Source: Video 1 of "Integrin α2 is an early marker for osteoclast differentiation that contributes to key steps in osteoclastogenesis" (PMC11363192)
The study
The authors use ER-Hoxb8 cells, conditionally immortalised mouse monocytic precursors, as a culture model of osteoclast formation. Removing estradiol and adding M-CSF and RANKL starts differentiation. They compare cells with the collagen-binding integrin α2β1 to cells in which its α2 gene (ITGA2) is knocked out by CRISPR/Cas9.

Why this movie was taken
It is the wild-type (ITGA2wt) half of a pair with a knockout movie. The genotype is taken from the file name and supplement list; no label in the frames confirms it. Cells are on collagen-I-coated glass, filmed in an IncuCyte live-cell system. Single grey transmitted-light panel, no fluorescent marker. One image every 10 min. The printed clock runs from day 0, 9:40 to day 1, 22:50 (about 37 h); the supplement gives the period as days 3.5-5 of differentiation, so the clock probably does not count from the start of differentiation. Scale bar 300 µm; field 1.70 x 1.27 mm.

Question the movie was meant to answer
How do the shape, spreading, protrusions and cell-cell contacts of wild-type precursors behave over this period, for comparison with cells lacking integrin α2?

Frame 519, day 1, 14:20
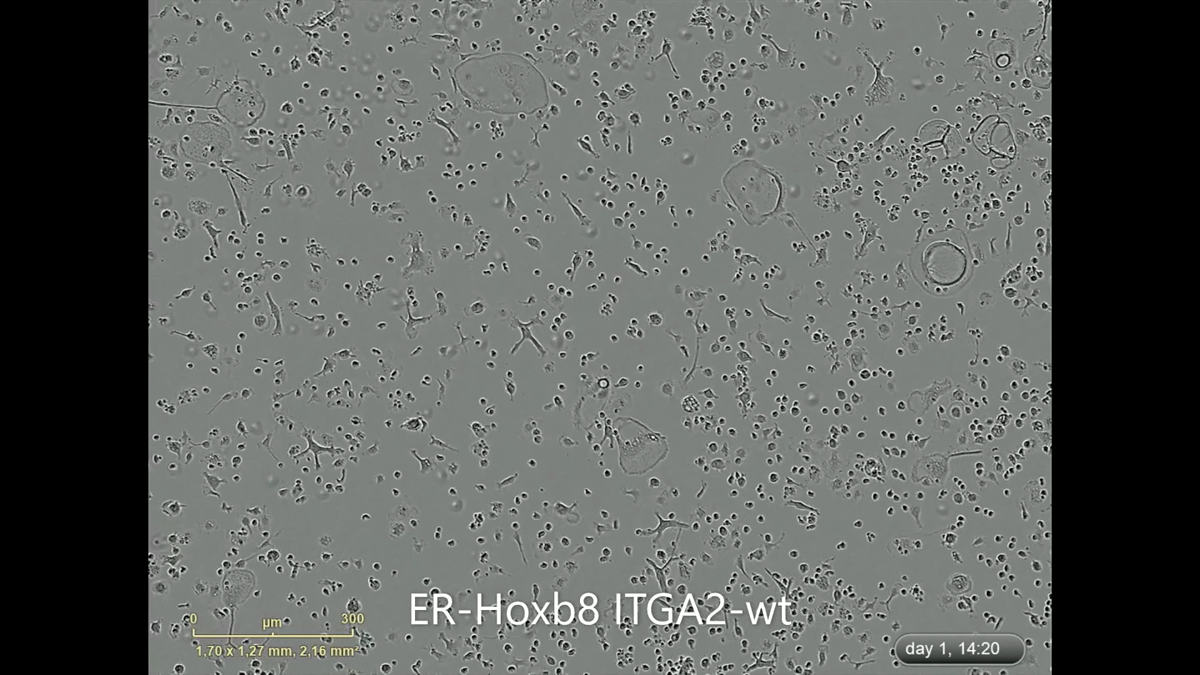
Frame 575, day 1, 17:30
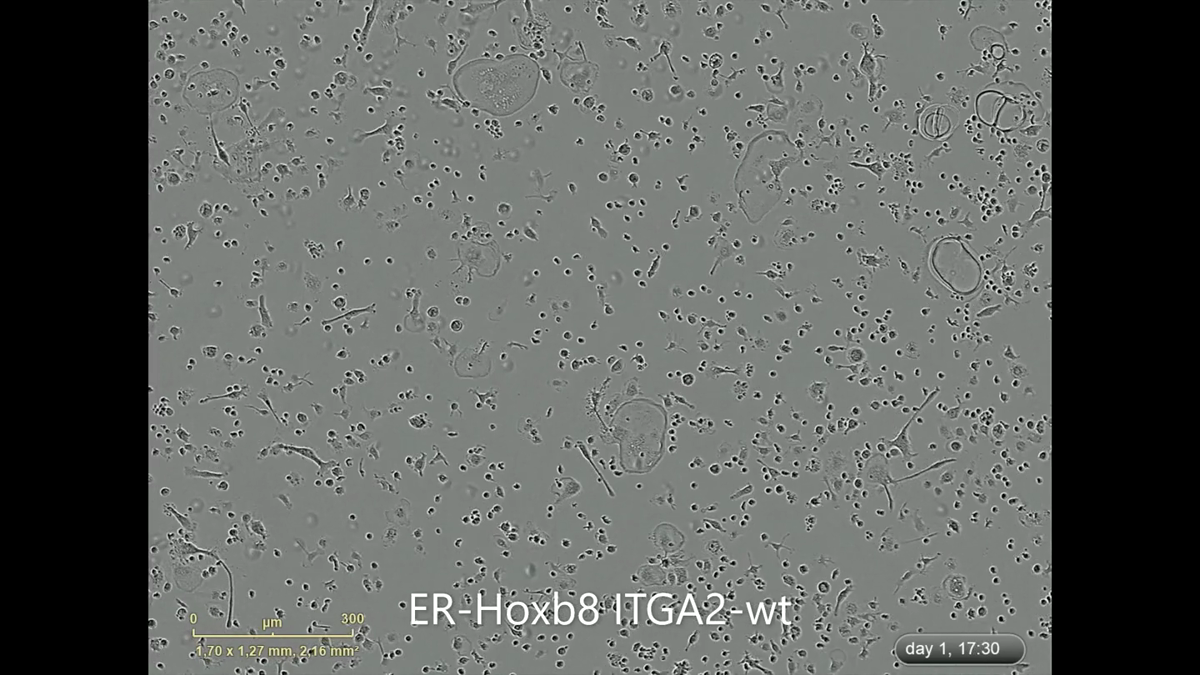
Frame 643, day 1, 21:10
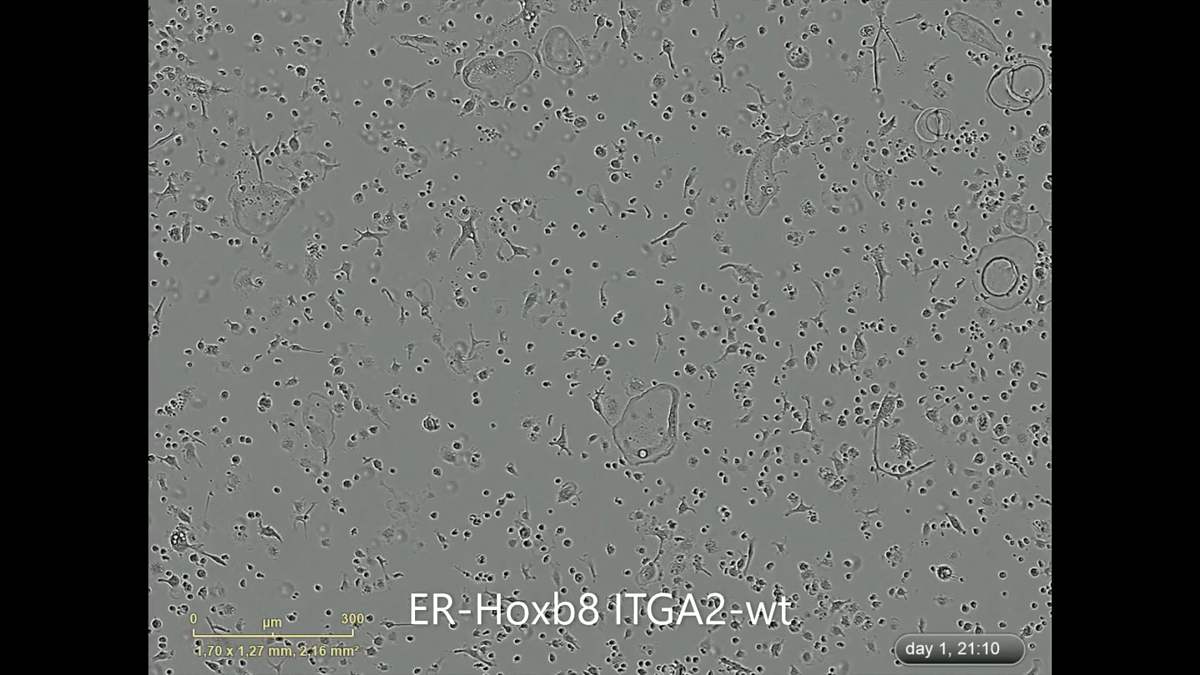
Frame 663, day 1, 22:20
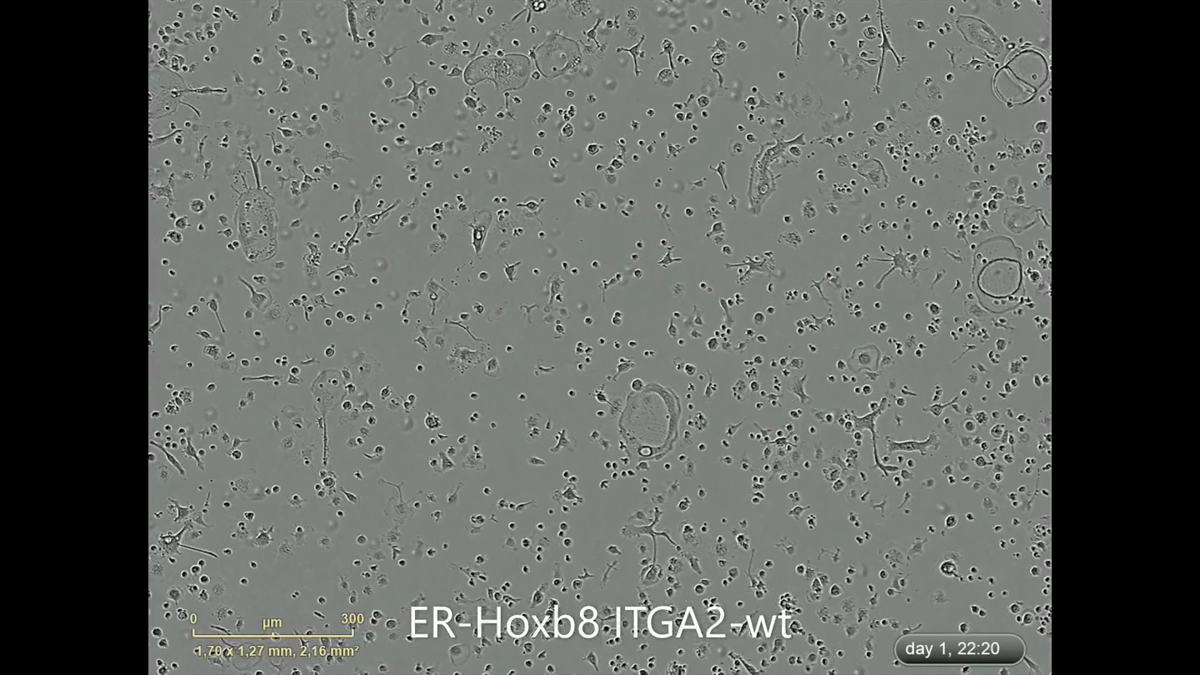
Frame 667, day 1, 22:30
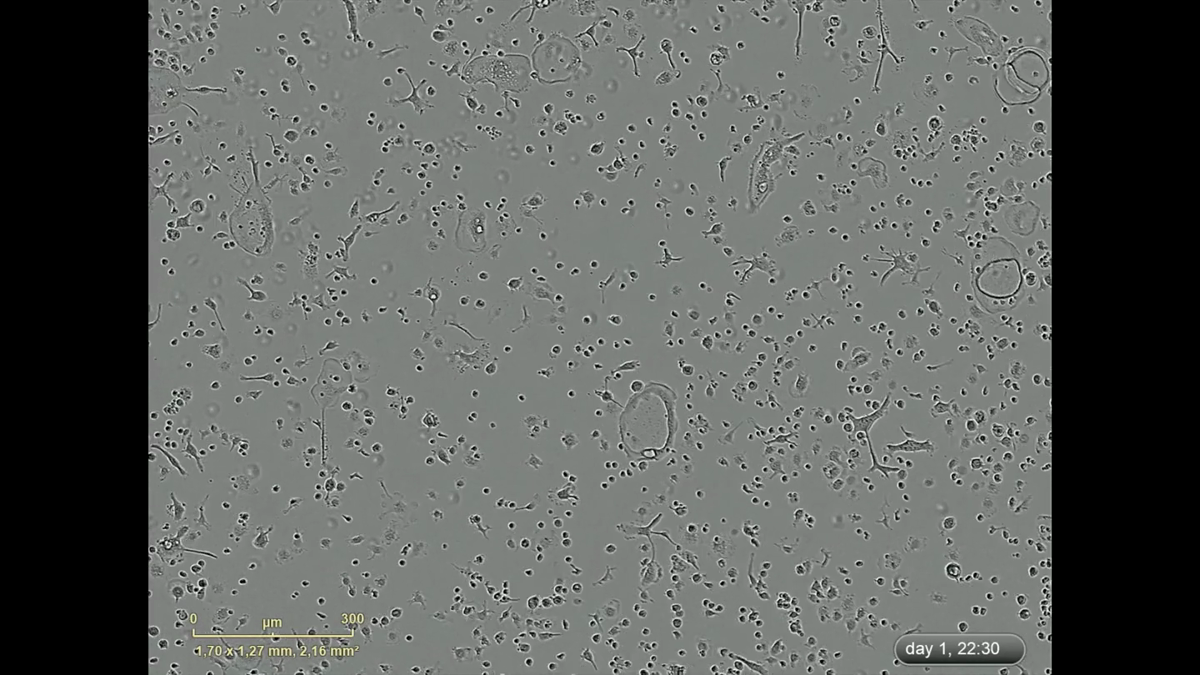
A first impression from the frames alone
Hidden fusion candidate: a flat neighbour stops being recognisable as the cell below centre roughly doubles in area. Seen: at day 1, 14:10-16:20 a thin flat cell with refractile inclusions lies against the upper-left margin of the disc-derived cell. At 17:30 only a faint remnant is at that margin, and by 18:20 no separate sheet of that kind is recognisable. Over the same two hours the lower cell grows from about 90 x 105 to about 135 x 170 µm (my estimate from the contact sheets), stays large afterwards and shows several small internal spots. The notes called this spreading. Inference: a lasting gain in area together with the loss of an adjacent spread cell is what fusion would look like without labels, unlike the meet-and-part encounters elsewhere. Alternatives are simple re-spreading, the neighbour crawling under or away, or the neighbour contracting into the small branched cell that stays at the margin, although a small branched cell was already between them at 14:10-14:20.

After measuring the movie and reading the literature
Giant cell may absorb part of a neighbour
In one event in a label-free film of forming bone-resorbing cells, a large flat cell seems to take in one grainy lobe of a flat neighbour, while the rest of the neighbour shrinks into a spiny body that stays attached by a thin thread for five hours; whether the membranes really merged is untested.

What cannot be tested comes first: nothing is labelled, so membrane merger and nuclear transfer are inferences, and this is one event.

The first reader suspected that a flat neighbour vanished into the large cell below the centre of the wild-type film. Stepping through the 10-minute images shows something more specific. From 15:20 to 16:40 the two flat cells lie edge to edge. At 16:50 the neighbour pinches: its upper sheet withdraws, leaving spiny fibres, while a grainy lobe of about 800 µm² stays at the contact. At 17:00-17:20 the line between lobe and large cell is no longer visible, and from 17:30 a sharp border returns, inside of where the lobe had been. A search for any line at the contact, with small dark cells masked, gives 18.7-19.9 just before, 11.0-14.3 during four consecutive images, and 16.4-19.5 after; interior paths during the dip reach 12.5-17.0 and a free edge stays at 17-21. This is weaker than my first fixed-window test, and 3 of 21 other images are equally low. The lobe's grainy patch moves across the old border, but after 17:40 it is too faint for reliable measurement. The withdrawn half becomes a spiny body with a thread to the large cell in 31 of 31 images until 22:50.

So the neighbour is not lost; most of it does become a branched cell, which partly meets the reader's own refuting condition. I favour partial fusion (about 55%) over overlap followed by retraction (about 30%), because the patch moves away from the remnant.

The doubling in area is real (about 4,000 to 9,000 µm²) but does not support fusion: it is nearly twice the whole neighbour, lies away from the contact, and the cell had re-spread before without any fusion seen. Meanwhile one small cell seems to be absorbed at the top edge at 17:50-18:20, by eye only.

In the knockout film one pair of flat bodies loses its shared border; no tethered remnant was seen. Two other wild-type flat pairs did not merge.

The source paper says some connected cells fuse and counts nuclei in fixed cells; its figures show thread-linked cells but not this sequence. Jansen and colleagues showed osteoclasts fusing together, dividing into tube-linked compartments, and one product fusing with a third cell. What may remain new is fusion of one compartment before it separates from its sister. Two-colour cells with a nuclear dye, imaged every minute, would decide.

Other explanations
1. Overlap and contraction without fusion (about 30%): the large cell slides over the lobe, which retracts into the remnant. For: the neighbour does contract, retraction fibres remain, a lobe fragment stays outside, the large cell was spreading, and overlap could also blur the contact line. Against: the patch moves inward while the remnant is outward, and no second edge is seen inside the large cell. 
2. Biting-off or engulfment of the lobe (about 7%): not separable at this resolution; no rim seen. 
3. Complete fusion with the spiny body as an open appendage (about 5%): the thread never visibly breaks. 
4. Re-spreading beside an independent neighbour (about 2%): explains area, not the moving patch. 
5. Artefact (about 1%): repeats identified, clock continuous, free edges stay sharp in the same images.

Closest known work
PMC3349023 (Jansen 2012, opened) is nearest: osteoclasts fuse in all combinations, including multinucleated with multinucleated; they split into compartments joined by thin tubes; after splitting, one product fused with a third osteoclast (Fig. 7). Left as possibly new: one compartment fusing while still tethered to its sister, seen once. 
PMC3397214 (opened): fission takes a few hours or less. 
PMC7938889 (passages): fission and fusion of daughters with neighbouring osteoclasts in living mice; no such tethered intermediate in what I read. 
PMC6221100 (passages): time-lapse classes of fusion (broad contact, cup, tube, from top); the small-cell event fits these. 
PMC7554939 (review passages): cites Jansen. 
PMC4048669, PMC5532409 (abstracts only).

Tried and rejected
Area conservation as a fusion test: failed, gain exceeds the neighbour. Fixed-window contact test: replaced as main evidence by the masked wide search, which weakened it. Automatic area tracing: strays in frames such as 507, 533, 565, 573, 585. Neighbour as the small branched cell: rejected by tracking. Repeat in wild type: 0 of 2 other flat pairs looked at merged. A check missed its target. Nuclear counting not possible without a dye.

